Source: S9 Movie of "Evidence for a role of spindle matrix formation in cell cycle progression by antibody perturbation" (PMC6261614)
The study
The authors film living syncytial Drosophila embryos, in which many nuclei share one cytoplasm, carrying fluorescently tagged proteins. They ask how cell cycle proteins are distributed during mitosis in relation to the spindle and to a proposed non-microtubule 'spindle matrix', comparing untreated embryos with embryos injected with a microtubule-depolymerising drug or an antibody.

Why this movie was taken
It is the untreated reference for the small GTPase Ran; nothing was injected. The embryo expresses Ran-Venus (green, shows where Ran is) and Tubulin-mCherry (red, shows tubulin, both free and in microtubules). Three panels show the same field: left, merge; middle, green only; right, red only (layout read from the colours). Confocal time-lapse, 63x objective. The printed clock (h:min:s) runs from 0 to 9 min; about 181 distinct frames, so roughly 3 s apart, many shown twice. No scale bar is given.

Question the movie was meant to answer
Where is Ran at each stage of a mitotic cycle in an unperturbed embryo, and how does its distribution compare with that of tubulin?

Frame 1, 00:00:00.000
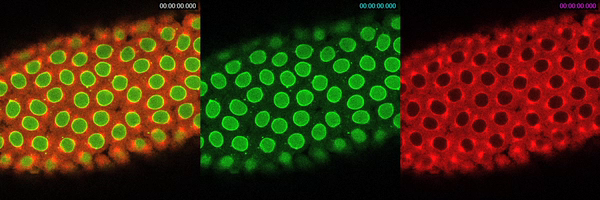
The syncytial embryo keeps its nuclei in one shared cytoplasm just under the surface, and neighbours divide almost in step because cell-cycle regulators act across that cytoplasm. Each nucleus has its own pair of centrosomes, which build its spindle from the common tubulin pool. From other work, the exchange factor RCC1 on chromatin loads Ran with GTP, while RanGAP outside the nucleus promotes hydrolysis. The resulting difference drives nuclear transport in interphase. In mitosis, Ran-GTP near chromosomes frees spindle assembly factors from importins. The movie asks where Ran goes once the envelope barrier is lost, and whether it simply follows tubulin; it shows total Ran, not its nucleotide state.

The nuclei are now in late interphase or early prophase, with their permeability barrier intact: Ran-Venus is concentrated inside, whereas tubulin is kept out, leaving dark nuclei. Ran also forms a bright rim, probably through binding at nuclear pores, and a few cytoplasmic specks may be pore-containing annulate lamellae. Many nuclei carry tubulin-rich caps on roughly opposite sides, so their centrosomes have probably already separated to nucleate microtubules from future spindle poles. No spindle has formed, and Ran and tubulin occupy largely complementary compartments.

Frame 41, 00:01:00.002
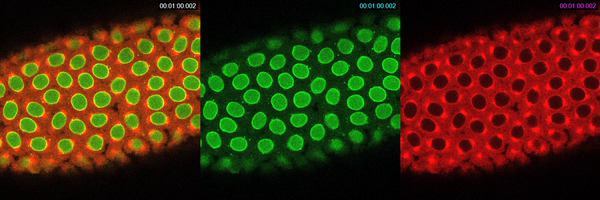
The nuclei are still preparing for division behind a working barrier: after a minute every in-focus nucleus still holds Ran-Venus and keeps tubulin out, so neither protein has begun to mix across the envelope. In a shared cytoplasm where mitotic kinase activity is probably rising, this means envelope permeabilisation has not yet been triggered.

The Ran rim persists but stands out a little less from the nuclear interior. Early loosening of pore-bound Ran could explain this, though a slight focus change could too, and the rim is too complete to suggest breakdown. Tubulin remains concentrated in caps at the nuclear edge, often on opposite sides, and several nuclei are now more oval or slightly angular. Astral microtubules and their motors may be pressing or pulling on the envelope at the centrosomes, but the movie does not show forces directly. No spindle fibres have entered the nuclear space.

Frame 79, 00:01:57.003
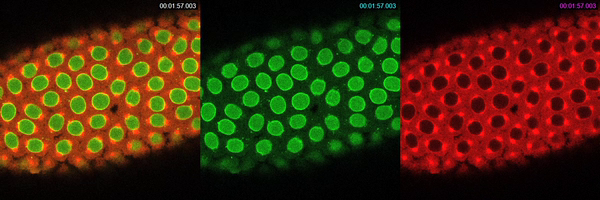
The nuclei remain in late prophase with the envelope barrier still working: nearly two minutes in, Ran-Venus is retained inside and tubulin is still excluded, with no fibres in the nuclear space. Ran is a small protein, so its retention probably reflects continued import and binding partners in the nucleus. Tubulin's exclusion is the more direct sign that the envelope has not opened.

The main change is at the centrosomes. In several nuclei the tubulin caps look somewhat more compact, and the nuclear edge beside them is flattened or slightly indented. This fits centrosomes maturing and nucleating more microtubules against the envelope, although small focus shifts also alter cap shape from frame to frame. Drosophila envelopes are known to open first near the spindle poles, so these sites are where entry would be expected.

The Ran rim is still continuous around most in-focus nuclei, but it keeps dimming: its excess over the nuclear interior has fallen by about a third since the start, while the interior level and nuclear size have barely changed. Pore-bound Ran may be loosening gradually before the barrier fails, though bleaching of a slowly exchanging rim pool could contribute.

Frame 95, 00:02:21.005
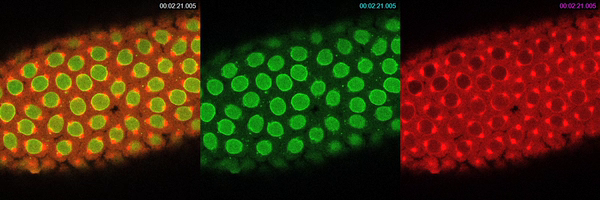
The nuclei are now losing their permeability barrier: tubulin, shut out until about 2:03, seeps into their interiors, and by 2:21 a typical nucleus has reached about four-fifths of the cytoplasmic level. Each nucleus takes about 20 seconds to fill, which suggests pores becoming leaky or small openings forming rather than the envelope collapsing. Timing varies locally. Some nuclei fill while neighbours stay dark, and a group toward one end of the embryo still excludes tubulin, consistent with mitotic kinase activity crossing threshold at slightly different times.

The incoming tubulin is diffuse, without resolved fibres, so it is probably mostly unpolymerised. It shows no clear entry from the poles, so the expected polar opening is not supported at this resolution. A thin tubulin rim outlines the filled nuclei, and the centrosomal caps have tightened into compact foci.

Ran-Venus nevertheless stays concentrated inside. Its rim is still visible but loses about half of its remaining excess over the interior as tubulin enters, consistent with pores coming apart as the barrier fails. Since tubulin dimers are larger and can now pass, free Ran should be able to leak out, so its retention probably reflects binding to chromatin, other nuclear components or envelope remnants, or simply slow escape.

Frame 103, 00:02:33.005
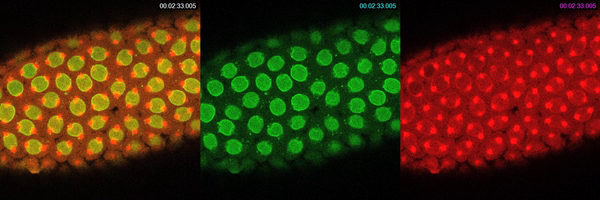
The lagging nuclei now lose their barrier too, and opening spreads across them as a local wave. The dark nuclei fill with tubulin over successive seconds, those nearest the already opened ones first. By 2:33 only a couple near the embryo's edge remain clearly darker than the cytoplasm. This order fits a mitotic kinase wave travelling through the shared cytoplasm, as reported in other work on these embryos.

In several earlier-opening nuclei, tubulin now appears slightly brighter inside than outside, although no fibres are resolved. Passive mixing alone should stop at equality, so tubulin is probably being retained by binding partners, by very short new microtubules, or by exclusion of organelles from the nuclear space. The centrosomal caps have rounded into compact foci, and the tubulin rim is fading in places.

Ran-Venus remains strongly nuclear, but its rim is less distinct in many nuclei, consistent with pore disassembly releasing rim-bound Ran. For now, Ran and tubulin overlap in the nuclear space, but Ran does not mark the centrosomes as tubulin does.

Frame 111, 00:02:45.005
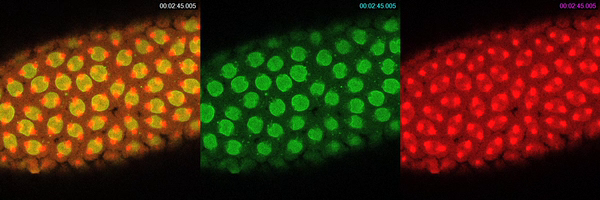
The nuclei go beyond barrier loss and start concentrating tubulin in the nuclear space. The last dark nuclei near the embryo's edge fill by about 2:39, completing the local wave. By 2:45 most nuclear regions are brighter in tubulin than the surrounding cytoplasm, including nuclei that only matched it at 2:33. This strengthens the earlier case for retention, since passive mixing would stop at equality. Tubulin may be binding nuclear-derived proteins or assembling into short microtubules. In other work on fly cells, it accumulates here even when microtubules are depolymerised.

The centrosomal foci also broaden inward, and several nuclear regions become oval between them. Early spindle microtubules are probably growing in from the poles, marking entry into prometaphase, but distinct fibres are not resolved.

Ran-Venus stays concentrated in the same space, notched at the centrosomes, while its rim keeps fading. Ran is therefore in place to promote assembly around chromosomes, though its GTP state is not shown.

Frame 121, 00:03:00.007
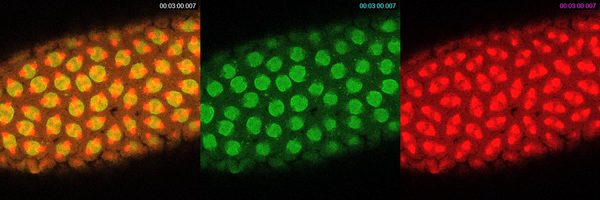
The nuclei are now in prometaphase, building spindles inward from both poles. Over 15 seconds the two centrosomal tubulin foci widen into wedges that reach into the nuclear space, and in many nuclei they meet across the middle as a spindle-shaped mass. Growth is gradual and not quite synchronous: some nuclei near the embryo's edge still show two separate poles. This supports the earlier reading of polar microtubule growth, although single fibres remain unresolved and assembly around chromosomes could also contribute. Small darker patches between the poles are probably chromosomes excluding tubulin.

Ran-Venus does not follow this reshaping. It still fills a rounder, broader domain, notched at the poles and extending beyond the tubulin along the spindle's flanks. Its rim fades further, leaving partial arcs around some nuclei, consistent with continuing pore disassembly around a persisting envelope remnant. Ran therefore occupies the former nuclear space before microtubules fill it, so its retention there is unlikely to depend on spindle microtubules alone.

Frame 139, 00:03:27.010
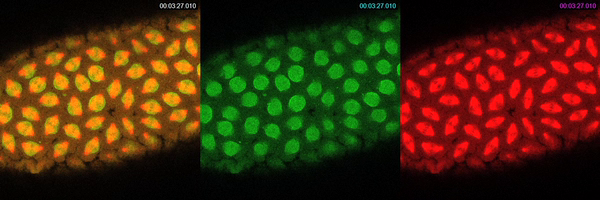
The nuclei turn their paired polar wedges into single bipolar spindles, moving through prometaphase toward metaphase. By about 3:12 tubulin bridges the middle of most spindles, and those near the embryo's edge that still had two separate poles mostly join by 3:27, so the earlier timing difference is closing. The spindles fill out across the middle by roughly a tenth while changing little in length, so microtubules are probably being added between two already spaced poles, and the sharper ends fit motors and crosslinkers focusing them. Small dark gaps persist near the middle, probably chromosomes being gathered there, although alignment cannot be judged without a DNA marker. Tubulin dims abruptly near 3:21 even outside the embryo, a detection change, so the dimmer cytoplasm is not evidence of recruitment into spindles.

Ran-Venus keeps its rounded domain, leaving Ran-rich flanks beside the tapering spindles and tubulin-rich poles outside it. Its rim has nearly gone, with faint arcs in a few nuclei, and the cytoplasmic specks are fewer, consistent with pore components dispersing. Ran's cytoplasmic level has crept up by about a fifth since the barrier failed, so a small part is probably escaping, but most remains confined to the former nuclear region without adopting the spindle's outline.

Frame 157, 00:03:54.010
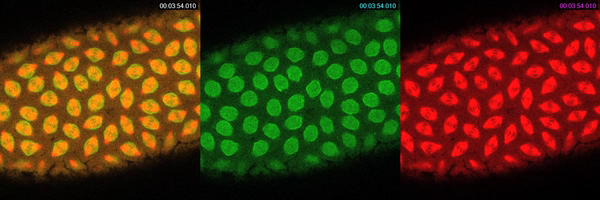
The spindles fill out rather than lengthen, with the nuclei still in late prometaphase or approaching metaphase. Pole-to-pole length changes little over 27 seconds, if anything shortening by about 5%, suggesting that outward and inward forces are nearly balanced, but many spindles become slightly fuller at the middle and occupy more of the Ran-Venus domain. More microtubules are probably being added and bundled within a fixed frame. Dark streaks between tubulin-rich strands become clearer near the middle, probably chromosomes excluding tubulin. They do not yet form one clean band across every spindle, so alignment remains uncertain. No chromosome separation is visible.

Ran-Venus remains throughout the former nuclear region, but its domain becomes slightly longer, more angular and lemon-shaped, so its outline now approaches the spindle's and the Ran-rich flanks narrow. Thin edges reappear around many domains after having nearly gone. A persisting envelope remnant could hold this Ran, though a focus shift, which also brings spindles near the embryo's edge into view, may sharpen it.

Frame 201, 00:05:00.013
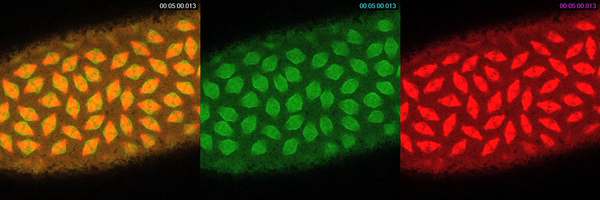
The spindles reach a metaphase-like steady state: they taper and lengthen by about a tenth until about 4:27, then hold nearly constant length to 5:00 with no chromosome separation. Microtubule growth, flux and motor forces are probably balanced while the checkpoint waits for kinetochore attachment. Small tubulin knobs, probably centrosomes, now cap many sharpened poles. The dark gaps near the middle are fewer and less streaky, which fits chromosomes gathering at the equator, but no clean plate is resolved.

Ran-Venus changes more. Its rounded domain becomes a diamond tapering toward the poles, so Ran increasingly takes on the spindle's outline. It still bulges beyond tubulin along the flanks and stops short of the polar tips. The spindle may be stretching a compliant envelope remnant around it, or Ran may be binding spindle-associated partners. The thin edges fade again. Ran's level in the spindle region falls slightly while its cytoplasmic level keeps creeping up, lowering the contrast between them from about 2.4 to 2.1. Bleaching alone would dim both, so slow escape is the better explanation, though the focus shift that loses the edge spindles could contribute.

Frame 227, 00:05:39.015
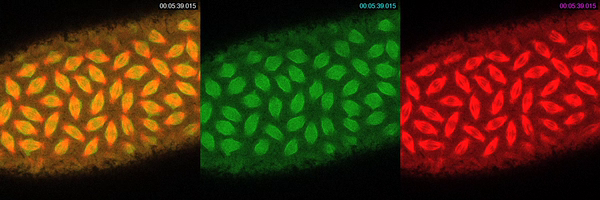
The spindles probably leave metaphase and enter early anaphase here. They stay compact and nearly constant in length until about 5:18, then from about 5:24 the diamonds round into smoother lenses. By 5:39 long dark gaps run lengthwise between tubulin bundles in most spindles, replacing the small mid-spindle gaps. Because this happens across the field within seconds, a shared trigger is likely, such as APC/C activation. Shortening kinetochore fibres and chromosomes starting poleward would thin the interior and expose the remaining interpolar bundles. Elongation also begins: about three-quarters of spindles are longer at 5:39 than at 5:18, typically by 6%, so interpolar bundles may already be sliding apart. Separating chromosomes are not resolved.

Ran-Venus follows the new shape: its angular domain becomes a smoother, often leaf-like one, its thin edges blur and the Ran-rich flanks narrow. Ran still stops short of the tubulin-rich poles and shows little of the streaking, so it matches the spindle's envelope better than its individual bundles. This is compatible with a compliant surrounding remnant or with loose binding to spindle-associated partners.

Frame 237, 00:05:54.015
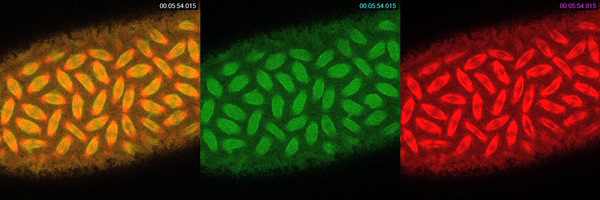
The spindles move further into probable anaphase, with elongation now general. Over 15 seconds every spindle that could be measured lengthens, typically by about 8%, while many lose their tapered outline and become slimmer, straighter-sided and blunter-ended. Lengthwise bundles remain, with dark gaps between them. Kinetochore fibres are probably shortening while antiparallel interpolar microtubules are kept and slide apart, as kinesin-5 does in other work on these embryos. Fine fibres fan into the cytoplasm from several poles, fitting astral growth at this stage. Separated chromosome sets remain unresolved, so the stage is inferred from spindle shape and length.

Ran-Venus changes shape with the spindle: its leaf-like domains lengthen and narrow by about a tenth each into long, smooth ovals that reach closer to the poles, and the flanking Ran-rich margins almost vanish. Tubulin still extends beyond Ran at the tips. Ran now closely matches the spindle body but stays nearly uniform across the bundles and gaps, which favours a diffuse or loosely bound pool within the spindle region over tight microtubule binding. A remnant envelope drawn out with the spindle could also shape it.

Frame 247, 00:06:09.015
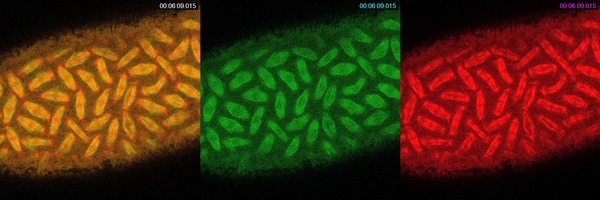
The spindles continue into clear anaphase B: most lengthen modestly again over these 15 seconds as they slim further. Tubulin is lost from their interiors while bundles persist lengthwise, often along the margins, so many look like open frames with blunt ends. Kinetochore fibres are probably disassembling as chromosomes near the poles, while motors slide the remaining interpolar bundles apart. A few spindles bow, as if elongating bundles were meeting resistance from crowded neighbours, though tilt could also curve them. Spindle tubulin falls as cytoplasmic tubulin rises, consistent with subunits returning to the shared pool, and fine astral fibres persist around the poles. Separated chromosome sets are still not resolved.

Ran-Venus lengthens with the spindles, its domains stretching and narrowing by about a tenth each, and its smooth ovals become more angular, some bent with their spindle. Faint brighter edges reappear on several domains, which fits Ran at a surrounding envelope remnant or along marginal bundles. Its interior stays fairly even and it still stops short of the tubulin-rich poles, so Ran follows the spindle's overall shape without mirroring tubulin's loss from the interior.

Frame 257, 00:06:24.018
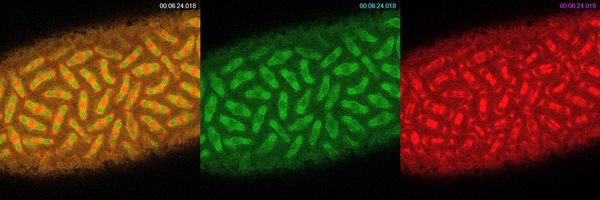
The spindles finish anaphase B and begin turning into central spindles, the telophase-like state. From about 6:15 tubulin thins between each pole and the spindle middle, and by 6:24 most spindles have broken into three parts: a compact central block and two polar crescents. Microtubules are probably depolymerising at the pole-proximal ends while antiparallel overlaps survive, perhaps stabilised by midzone crosslinkers such as Feo/PRC1. The poles also move modestly further apart. The new gaps are probably where separated chromosome sets sit and exclude tubulin, the best evidence for segregation so far, though DNA is unlabelled.

Ran-Venus does not break up with the tubulin. It spans the central spindle and the gaps as one continuous domain, often waisted with fuller ends, and its edges sharpen, especially around those ends. Ran therefore does not need dense microtubules to stay there. It may be binding chromatin or envelope membranes beginning to assemble around daughter nuclei, but no closed daughter nuclei are resolved yet.

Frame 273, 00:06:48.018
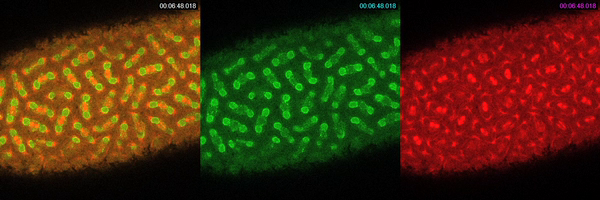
The spindles move through telophase as daughter nuclei re-form at both ends. Ran-Venus brightens at the ends by about 6:30, gathers into rounded caps by 6:36, and by 6:48 many form small, nearly closed rings with dimmer centres. The paired rings are the clearest evidence yet that the chromosomes have segregated. Ran is probably binding decondensing chromatin and newly assembling pores and envelope; in other work, Ran-GTP made at chromatin promotes both. Renewed import may contribute, but rings alone do not show a working barrier.

Between daughters, Ran dims into a narrow, increasingly speckled sleeve, fitting a breaking-up envelope remnant, with some Ran perhaps moving to the new nuclei. A few spindles lag, keeping longer Ran domains.

Tubulin does the opposite: it stays concentrated midway between the daughters in shorter central spindles, some now two-lobed around a darker midline, probably a dense overlap zone. Polar crescents weaken while fine, curved astral fibres spread around the nuclei. Ran and tubulin are thus separating again.

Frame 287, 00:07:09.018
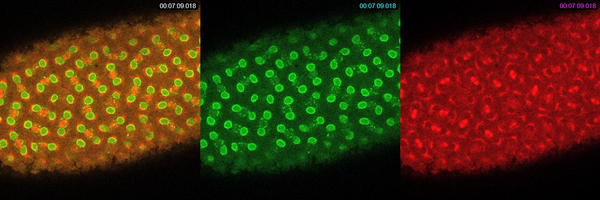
The daughter nuclei close and begin to grow, so the two ends of each former spindle become separate nuclear compartments. By about 7:00 most Ran-Venus rings look complete, and by 7:09 they are larger, smoother ovals with interiors clearly richer in Ran than the cytoplasm. Envelope and pores are probably sealing around decondensing chromatin, and this filling strengthens the case for renewed import, although binding to chromatin could also contribute. Clear tubulin exclusion, the better barrier test, is not yet resolved.

The Ran sleeve between sisters fades and resolves into discrete specks. The remnant envelope is probably fragmenting, perhaps into pore-containing membranes like the cytoplasmic specks seen at the start. Lagging pairs, which still had long Ran domains at 6:48, mostly catch up, though a few keep a sleeve.

Central spindles shorten and dim but still lie between sisters, so they outlast most of the Ran around them. Tubulin arcs now curve around the nuclei's outer sides, probably astral microtubules from their centrosomes.

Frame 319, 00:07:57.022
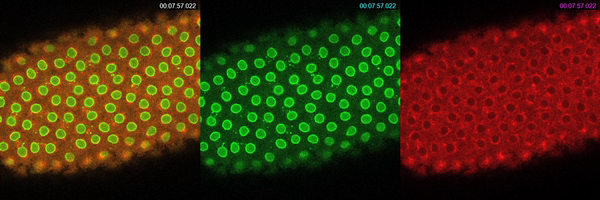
The daughter nuclei restore a working barrier and return to interphase. Tubulin-dark interiors, faint in a few nuclei by about 7:24, are widespread by 7:33 and clear in nearly every in-focus nucleus by 7:57, supplying the barrier test missing at 7:09. Ran-Venus had already filled these nuclei, so Ran enrichment precedes clear tubulin exclusion. Sealed envelopes probably keep tubulin out as import swells the nuclei; active tubulin export, reported in other work, may also help. The nuclei round up and enlarge, with Ran filling the interior and marking a continuous rim, consistent with functional pores and renewed import.

The central spindles fade over the same period, leaving scattered remnants at 7:48 and almost none by 7:57. Their antiparallel microtubules probably depolymerise into the shared pool, as no dividing cell persists around each pair. The pole-side tubulin arcs thin into weak perinuclear rims, and the Ran sleeves are gone, leaving fewer specks. Ran and tubulin again occupy complementary compartments, as at the start.

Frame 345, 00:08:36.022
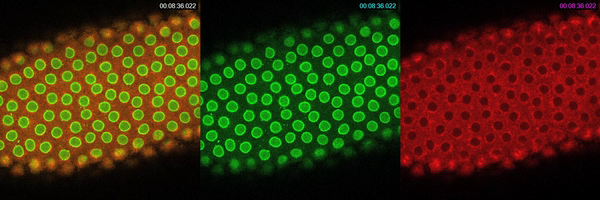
The daughter nuclei grow as early interphase compartments, probably importing protein and expanding their envelopes behind a restored barrier. Over 39 seconds their cross-section enlarges by about a fifth and most become rounder. Ran-Venus does not brighten inside; its interior level eases by a few percent while the cytoplasmic level falls similarly, so the nuclear-to-cytoplasmic contrast holds. Because the nuclei are swelling, holding that level still means a larger total amount of Ran inside, which fits continued import drawing on the cytoplasmic pool. Tubulin exclusion sharpens too, supporting the barrier reading, although larger nuclei also suffer less blur from cytoplasm above and below.

Ran's continuous rim stays as prominent as before, so pore-bound Ran keeps pace as the envelope expands. The Ran specks become scarcer, and a few linger against nuclear edges. In other work on these embryos, annulate lamellae insert into growing envelopes, supplying membrane and pores (PMC4967450); that could explain the loss here, but specks may also disperse or leave focus, and no fusion is resolved.

Tubulin becomes more even through the cytoplasm, with only weak perinuclear rims and no central spindle remnants, consistent with mitotic arrays returning subunits to the shared pool.

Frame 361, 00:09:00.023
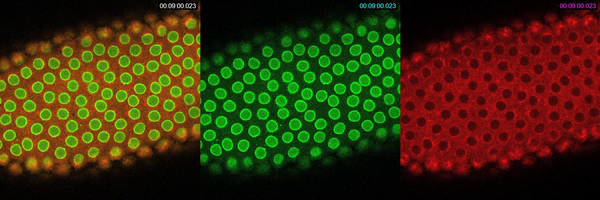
The daughter nuclei continue early interphase and keep growing at nearly the same pace: over 24 seconds their cross-section enlarges by about another tenth, and several become rounder. Ran-Venus stays at a steady high level inside with a continuous rim, so import is probably keeping up with the added volume. Tubulin exclusion deepens slightly, from about 0.60 to 0.55 of the surrounding level, as expected for larger nuclei behind a stable barrier, partly because they are less blurred by the cytoplasm around them.

Only a few Ran specks remain. One small cluster stays against the edge of the same nucleus throughout, so contact with the envelope is stable there, but the frames do not show insertion. Tubulin stays diffuse with weak perinuclear rims and none of the strong paired caps seen at the start, so the next spindle poles are not yet evident.

The cycle closes with Ran and tubulin in complementary compartments. In between, Ran stayed in the spindle region, followed its overall outline only from metaphase into anaphase, and moved to the daughter nuclei while tubulin remained in the central spindles.

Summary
Nuclei sharing one cytoplasm pass through mitosis nearly in step, each exchanging its envelope barrier for a spindle and then rebuilding it. At 0:00 Ran-Venus fills and rims the nuclei while tubulin is excluded and capped at centrosomes. Between about 2:03 and 2:39 tubulin enters, each nucleus filling over about 20 seconds, then exceeds cytoplasmic levels by 2:45, yet most Ran stays concentrated there. Polar microtubules form bipolar spindles by about 3:27, which extend slightly until 4:27 and then hold a metaphase-like length until about 5:18. Anaphase is inferred from spindle shape from 5:24, with most spindles lengthening by 5:39 and all measurable ones by 5:54. By 6:24 tubulin breaks into central spindles and polar crescents. Ran gathers into paired daughter rings by 6:48, probably on chromatin and re-forming envelope, while tubulin persists between them. Daughters exclude tubulin clearly by 7:57 and are still growing at 9:00, when more numerous, smaller nuclei again hold Ran and exclude tubulin. Chromosomes and Ran's nucleotide state were not labelled.

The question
The movie answers where total Ran is clearly, but why it is there only partly. In interphase Ran is nuclear with a bright rim, complementary to tubulin (0:00, 9:00). After tubulin enters, Ran keeps the former nuclear domain, notched at the centrosomes (2:45), while its cytoplasmic level creeps up, so a little probably escapes. At metaphase it forms a diamond wider than the tubulin along the flanks and short of the poles (5:00). It follows overall spindle shape into anaphase without its bundles. In telophase they separate: Ran joins daughter nuclei, tubulin the central spindle (6:48). Ran therefore does not simply follow tubulin. In the study's colchicine-treated embryo Ran stays about twofold enriched after tubulin enters although no spindle forms, so spindle microtubules are not required to hold it. A matrix, envelope remnants or chromatin could each do so; this untreated movie cannot distinguish them.

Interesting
1. Tubulin entry is staggered between neighbouring nuclei (half-filled between 2:13 and 2:29). Neighbours share timing and the last nuclei lie together near one edge, but a straight front accounts for only about 40% of the variation. A mitotic kinase wave is a likely but untested cause. A Cdk1 activity sensor with an inert dextran would show whether kinase activation precedes opening.

2. Tubulin exceeds cytoplasmic levels before fibres are resolved (2:33–2:45). Two of the study's other movies narrow the cause: with colchicine tubulin still reaches about 1.3 times the cytoplasmic level, whereas 70 kDa dextran in an embryo without the drug only equalises. Binding of unpolymerised tubulin therefore looks more likely than organelle exclusion or short microtubules alone. FRAP of tubulin with dextran in the same colchicine-treated embryo would measure it.

3. Ran enriches in daughter nuclei (7:09) before tubulin exclusion is clear (from about 7:24), while the Ran sleeve between sisters becomes specks. Chromatin binding may precede import, but blur in small nuclei could delay visible exclusion. The specks may be pore-containing membranes, a tentative reading that fits published pore assembly on membranes at the spindle in late mitosis (PMC4967450). Imaging Ran with an import reporter, a nucleoporin and a membrane marker would test both, with electron microscopy to identify the specks.

